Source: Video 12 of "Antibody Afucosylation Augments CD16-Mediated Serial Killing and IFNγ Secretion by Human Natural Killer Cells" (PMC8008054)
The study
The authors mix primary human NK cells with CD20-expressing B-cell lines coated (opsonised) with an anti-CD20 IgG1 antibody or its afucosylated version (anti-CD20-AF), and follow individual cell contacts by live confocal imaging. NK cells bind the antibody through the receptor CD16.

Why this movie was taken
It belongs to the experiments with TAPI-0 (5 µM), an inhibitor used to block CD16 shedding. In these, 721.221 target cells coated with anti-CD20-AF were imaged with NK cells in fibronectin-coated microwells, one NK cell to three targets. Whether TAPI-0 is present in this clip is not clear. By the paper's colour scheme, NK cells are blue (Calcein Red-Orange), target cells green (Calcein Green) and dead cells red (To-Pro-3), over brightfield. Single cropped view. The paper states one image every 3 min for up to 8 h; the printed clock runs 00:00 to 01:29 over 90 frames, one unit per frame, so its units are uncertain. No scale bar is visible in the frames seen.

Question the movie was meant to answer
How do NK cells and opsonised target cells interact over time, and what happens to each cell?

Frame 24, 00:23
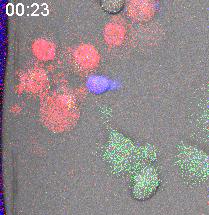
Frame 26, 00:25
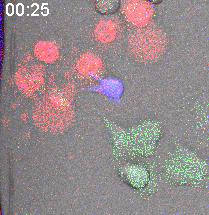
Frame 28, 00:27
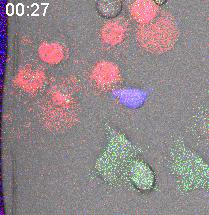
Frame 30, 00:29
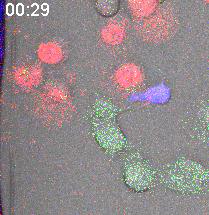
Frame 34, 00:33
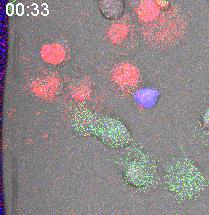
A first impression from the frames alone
The towing link carries a small calcein- and To-Pro-3-positive scrap that may belong to a different victim. Seen: the NK cell drags one corpse while nearby corpses barely move or shift the opposite way. In the close-ups, bright specks combining Calcein Green and To-Pro-3 sit at the corpse edge facing the NK cell from about frame 21. They stay at that junction through the tow (frames 26-39). The corpse body had lost most of its calcein long before, whereas the neighbouring paired victim still held some when the NK cell lay between them. Inference: the load may be borne by a membrane fragment torn from the second victim, or by a patch of target membrane drawn out by antibody-CD16 bonds, rather than by direct NK-corpse contact. Retained calcein would suggest a partly sealed fragment. If CD16 shedding is blocked, opsonised debris could stay on the NK cell as a sticky linker. Video 11 without TAPI-0 also shows a lasting tether, so the drug is not implicated by this alone.

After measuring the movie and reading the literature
Towed corpse keeps dye where killer holds it
A killer cell pulls along a dead victim whose facing edge keeps a small patch of living-cell dye, more likely the victim's own leftover dye than a scrap torn from another cell, though neither is proven.

What cannot be decided comes first. All targets carry the same dye, so these frames cannot name the cell that the specks came from, and nothing labels the bonds that pull. One test also went partly against my reading: the bright pixels on the NK-facing rim dip at frames 21-25 and then rise 1.5-1.7 fold during the tow. I withdraw the claim that no signal was gained.

What is seen is one NK cell walking off with one dead B cell. The corpse moves about 47 px in 13 frames while two other corpses move 5-8 px. Bright green-plane pixels lie on its NK-facing edge in 18 of 18 frames, about 6-7% of that rim at frames 26-38 against about 1% or less behind, and 0 of 2 control corpses show this. The patch belongs to the corpse: its radius varies by 0.8 px, its distance to the NK cell by 3.9 px. A strict yellow test finds almost nothing, so the double dye content is not shown.

The more likely source is the corpse itself. Its dye drains steeply after frame 9; the tow-time level is only what it already had at frames 17-20. The asymmetry is present by then, near the angle where the NK cell had sat, and later turns after it. Two other movies offer cases without a second donor. In Video 3 the NK cell tows its first victim before killing another, and the facing side is brighter in 13 of 14 frames. In Video 10 one victim held by one NK cell is brighter on that side in 7 of 7 frames.

This is not a rule. Video 11 is near-null, and Videos 1 and 5 show no clear patch by eye, so the pattern holds in 2 of 5 opened movies besides this one. In this movie the paired victims lay in the same direction at frames 17-24, and debris from them could explain the later rise. I give own dye about 60%, a second-victim scrap about 20%, a mixture about 12%, artefact about 8% (inference).

The paper reports killing without prior detachment and plots reduced detachment with TAPI-0, but neither the text read nor Figures 2-5 shows the patch or discusses towing. Lasting attachment to dead targets is known. The sighting is right, the favoured reading is not supported, and what is new is small: a dye-bright held face in two towed corpses, cause and load untested.

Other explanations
1. Scrap from a second victim: about 20%. For: paired victims held calcein in frames 13-20 with the NK cell between them; debris nearby; the 1.5-1.7 fold rise on the facing rim after frames 21-25. Against: asymmetry already at frames 17-20, level not above that time, patch fixed to the corpse rim, and 2 movies show such a patch with no second victim of that NK cell.
2. Own membrane or cytoplasm pulled into a thread by antibody-CD16 bonds: a sub-form of the best explanation, at most a quarter of it. For: a short line of bright dots toward the NK cell in 2 frames (22 and 26). Against: not seen steadily, no label.
3. Mixture of own dye and debris: about 12%; it would fit both the early patch and the later rise.
4. Noise, colour coding or NK signal bleeding into green: about 8%. Against: 0 of 2 control corpses and not the far side. For: the NK body itself is bright in the green plane, and masking at its edge is imperfect.
5. TAPI-0 makes debris sticky: not testable. Video 3, which is not described as a TAPI-0 movie, shows both tow and patch.

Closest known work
Nearest: PMC6122987 (opened by search terms). Same laboratory; with TAPI-0 an NK cell stays attached to a dead target to the end of recording, and CD16 shedding aids detachment. Same: lasting hold on a corpse. Left as new: one tow with a green-bright patch at the held face.
PMC1828617 (opened by search terms): some NK cells stay attached to lysed 221 targets, and one NK cell can contact two or more. No junction patch in the passages read.
PMC3022012 (opened by search terms): rituximab and CD20 gather at the B-cell uropod and macrophage contact, with puncta passing to the macrophage. Differs: macrophages, antibody label, not calcein in corpses.
PMC8231098, PMC9326535, PMC3480409: search listings only, not opened (trogocytosis reviews; NK nanotubes).

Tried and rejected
Channel-excess maps hid the specks. A strict yellow threshold found almost none. First tracking centres were off by several px and were refined. The first Video 10 angle test saturated and was replaced by a within-corpse brightness test; its percentile threshold is relative, so it shows asymmetry, not amount. In Video 3 the first sector test lacked an NK mask and was repeated with one. The claim of no gain in signal was tested and withdrawn. An orange fringe under the NK cell was tested as a possible riding scrap; raw red is mostly near background, so a colour-coding fringe is not excluded.

